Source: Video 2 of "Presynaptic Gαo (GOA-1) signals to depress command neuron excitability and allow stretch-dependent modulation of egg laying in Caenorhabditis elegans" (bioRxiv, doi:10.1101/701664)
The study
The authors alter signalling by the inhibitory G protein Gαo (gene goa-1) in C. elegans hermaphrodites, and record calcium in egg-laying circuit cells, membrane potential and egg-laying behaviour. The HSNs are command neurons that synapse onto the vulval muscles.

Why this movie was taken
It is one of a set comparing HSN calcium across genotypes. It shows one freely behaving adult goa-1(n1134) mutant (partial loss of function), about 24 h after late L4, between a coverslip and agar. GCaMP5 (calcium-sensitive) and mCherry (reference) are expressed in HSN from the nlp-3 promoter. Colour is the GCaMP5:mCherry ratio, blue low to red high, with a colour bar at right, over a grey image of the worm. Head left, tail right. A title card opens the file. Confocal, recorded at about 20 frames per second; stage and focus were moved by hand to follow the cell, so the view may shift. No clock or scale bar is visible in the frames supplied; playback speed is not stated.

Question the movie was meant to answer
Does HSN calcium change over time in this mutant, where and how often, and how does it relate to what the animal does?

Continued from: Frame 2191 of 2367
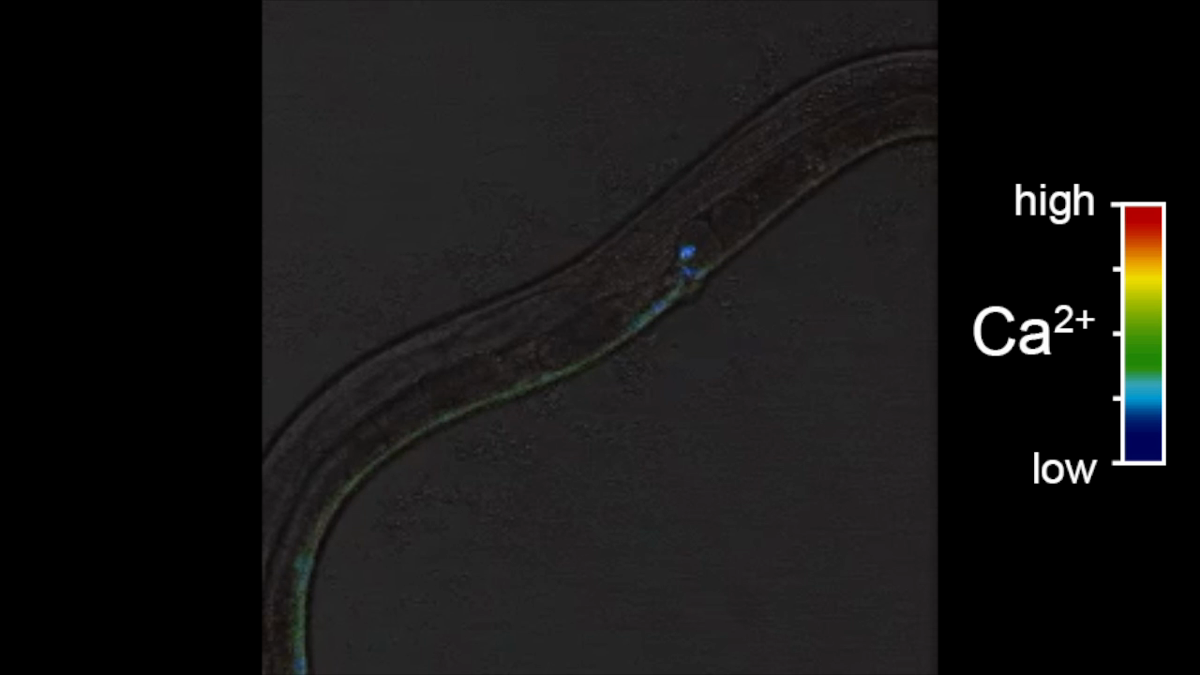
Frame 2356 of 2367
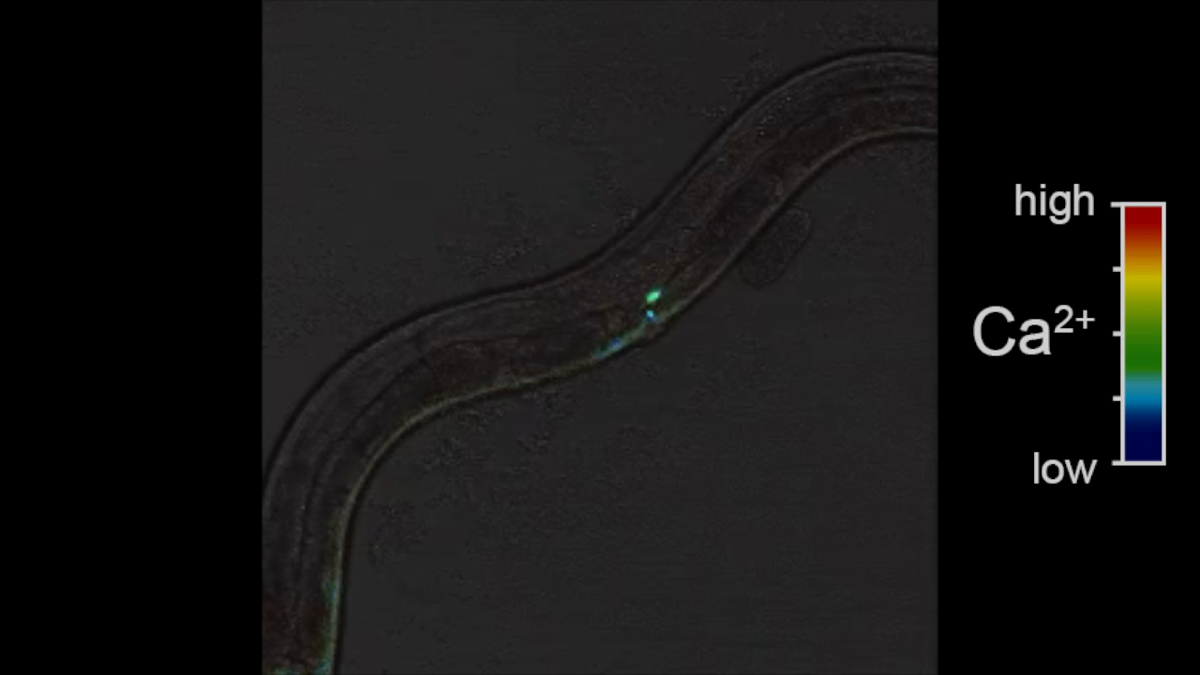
HSN ends its long silence with a second clear calcium transient, and this time an egg is laid. Soma and presumed synaptic region by the vulva go from low at about frame 2225 to their plateau by 2237, as expected if depolarization opens calcium channels throughout the cell. As in the first transient, the neurite by the vulva peaks higher than the soma, near mid-scale, until about 2270. It then falls to the soma's level and begins to drop below it by about 2353, while the soma stays moderately raised.

An oval egg is outside at the vulva by frame 2305 but not at 2301, so expulsion is abrupt and follows the rise by about 70 frames, roughly 3.5 seconds if playback is real time. In wild type, HSN calcium peaks about 2 seconds before egg release and then decays slowly (PMC5142809). HSN transmitters probably made the vulval muscles excitable enough to expel the egg, although muscle calcium is not shown.

The animal makes little net movement as calcium rises, backs by about half its body width between about 2289 and 2305 as the egg comes out, and from about 2315 crawls forward, leaving the egg tailward of the vulva. The first transient, about 1,100 frames earlier, had a similar height and produced no visible egg, so success probably also depends on the muscles and egg position.

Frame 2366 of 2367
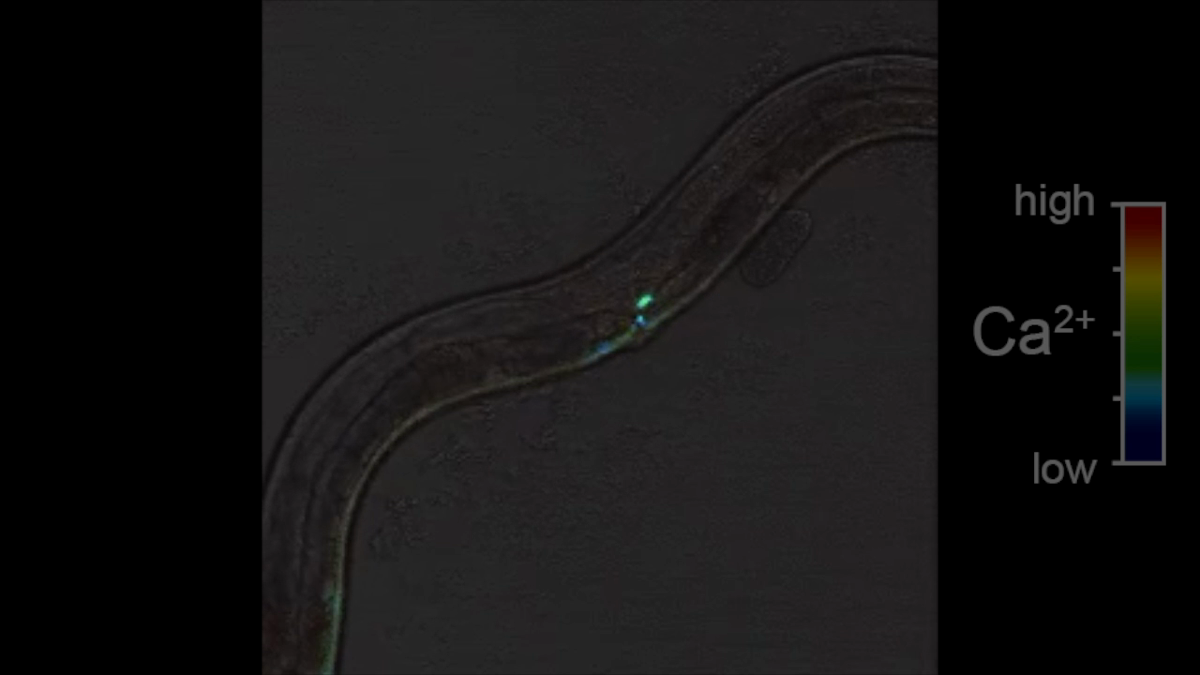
HSN is still recovering as the movie ends: its soma stays moderately raised, the presumed synaptic region by the vulva has fallen below it but not clearly to its floor, and the axon swelling just headward is low. No further rise appears over these ten frames. The soma has hardly declined since the egg was laid, much as it held a plateau after the first transient before dropping, so slow clearance and weak continued firing cannot be told apart, and its return to baseline is not seen. The fading scale is an edit, not a calcium change.

The animal crawls slowly forward. The egg and debris hold their places while the vulva moves away from the egg, and each part of the body follows the curve of the part ahead. No second egg emerges.

Overall, this mutant HSN fired two clear transients about 1,100 frames apart (roughly 55 seconds if real time), plus a probable tail at the start, and only the last was followed by a visible egg. Weakened Gαo thus leaves real quiet periods. In wild type the mean interval between HSN transients is about 17 seconds in the active state and 41 seconds in the inactive state (PMC5142809), so this single gap is not short. Whether the mutant's rate differs needs longer recordings of several animals.

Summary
HSN motor neurons excite the vulval muscles through transmitters, and Gαo normally restrains this circuit. In this goa-1(n1134) animal, HSN calcium began raised (frames 121–161), probably the tail of an unseen transient, dropped by about frame 175 and drifted to its floor by about frame 513. HSN then stayed quiet, with small soma-only changes that could be focus, while the animal crawled, paused and changed bends. Soma and presumed synaptic region rose together between frames 1129 and 1137, as the animal made a short forward step; the synaptic region peaked higher, and the soma kept a slow tail to about frame 1440. No egg was visible. Silence followed through backing, forward crawling and more backing. A second shared rise came between frames 2225 and 2237. An egg was expelled between frames 2301 and 2305, roughly 3.5 seconds later if playback is real time, during a brief backward movement, and the animal then crawled away from it. At the end the soma was still raised. Presumably depolarization opened calcium channels in each event, and reduced Gαo still allowed the cell to fall quiet between them.

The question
Partly answered. HSN calcium does change: two clear transients (frames 1129–1137 and 2225–2237) appear about 1,100 frames apart, roughly 55 seconds if real time, plus a probable tail at the start. Both involve soma and presumed synaptic region, with a slight axonal rise in the first; frames 611 and 1951 show the quiet state. Crawling, backing, pausing and ventral or dorsal bends all occurred without a transient, so none was sufficient. Only the second transient was followed by a visible egg, which is one association and not proof of cause; in wild type only about 11% of HSN transients accompany an egg, but nearly all eggs fall within one (PMC5142809). A mutant rate cannot be drawn from this animal. The authors' companion wild-type recording also has several transients separated by quiet gaps, so the gaps here cannot be credited to the Gαo that remains. The authors caption this clip as an active state, so it does not test the inactive one.

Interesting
1. The presumed synaptic region peaked higher and fell sooner than the soma in both transients, and it was ahead of the soma at the first sampled moment of the first. Thin neurites may load and clear calcium faster, or the soma may keep firing weakly. Confidence is moderate, because the pattern repeated, but focus shifted and only two events were seen. Fast volumetric ratio imaging with simultaneous voltage recording would separate these.

2. One transient preceded an egg and one did not, although the two reached similar heights and probable eggs were retained throughout. Vulval muscle readiness or egg position may set success more than HSN transient size; in wild type, size does not predict release (PMC5142809). Confidence is low with one event of each kind. Imaging HSN and vulval muscle calcium together, with optogenetic HSN pulses at different egg loads, would test it.

3. A short forward step accompanied the first rise, but the animal made little net movement during the second, backed briefly as the egg came out, then crawled forward. In other work HSN peaks are time-locked to increases in speed (PMC10081309), so the first step could be HSN output, but coincidence is likely, since the animal also moved both ways without transients. Confidence is low. Aligning locomotion to many HSN events, with and without egg release, and cutting the HSN axon headward of the vulva would test it.

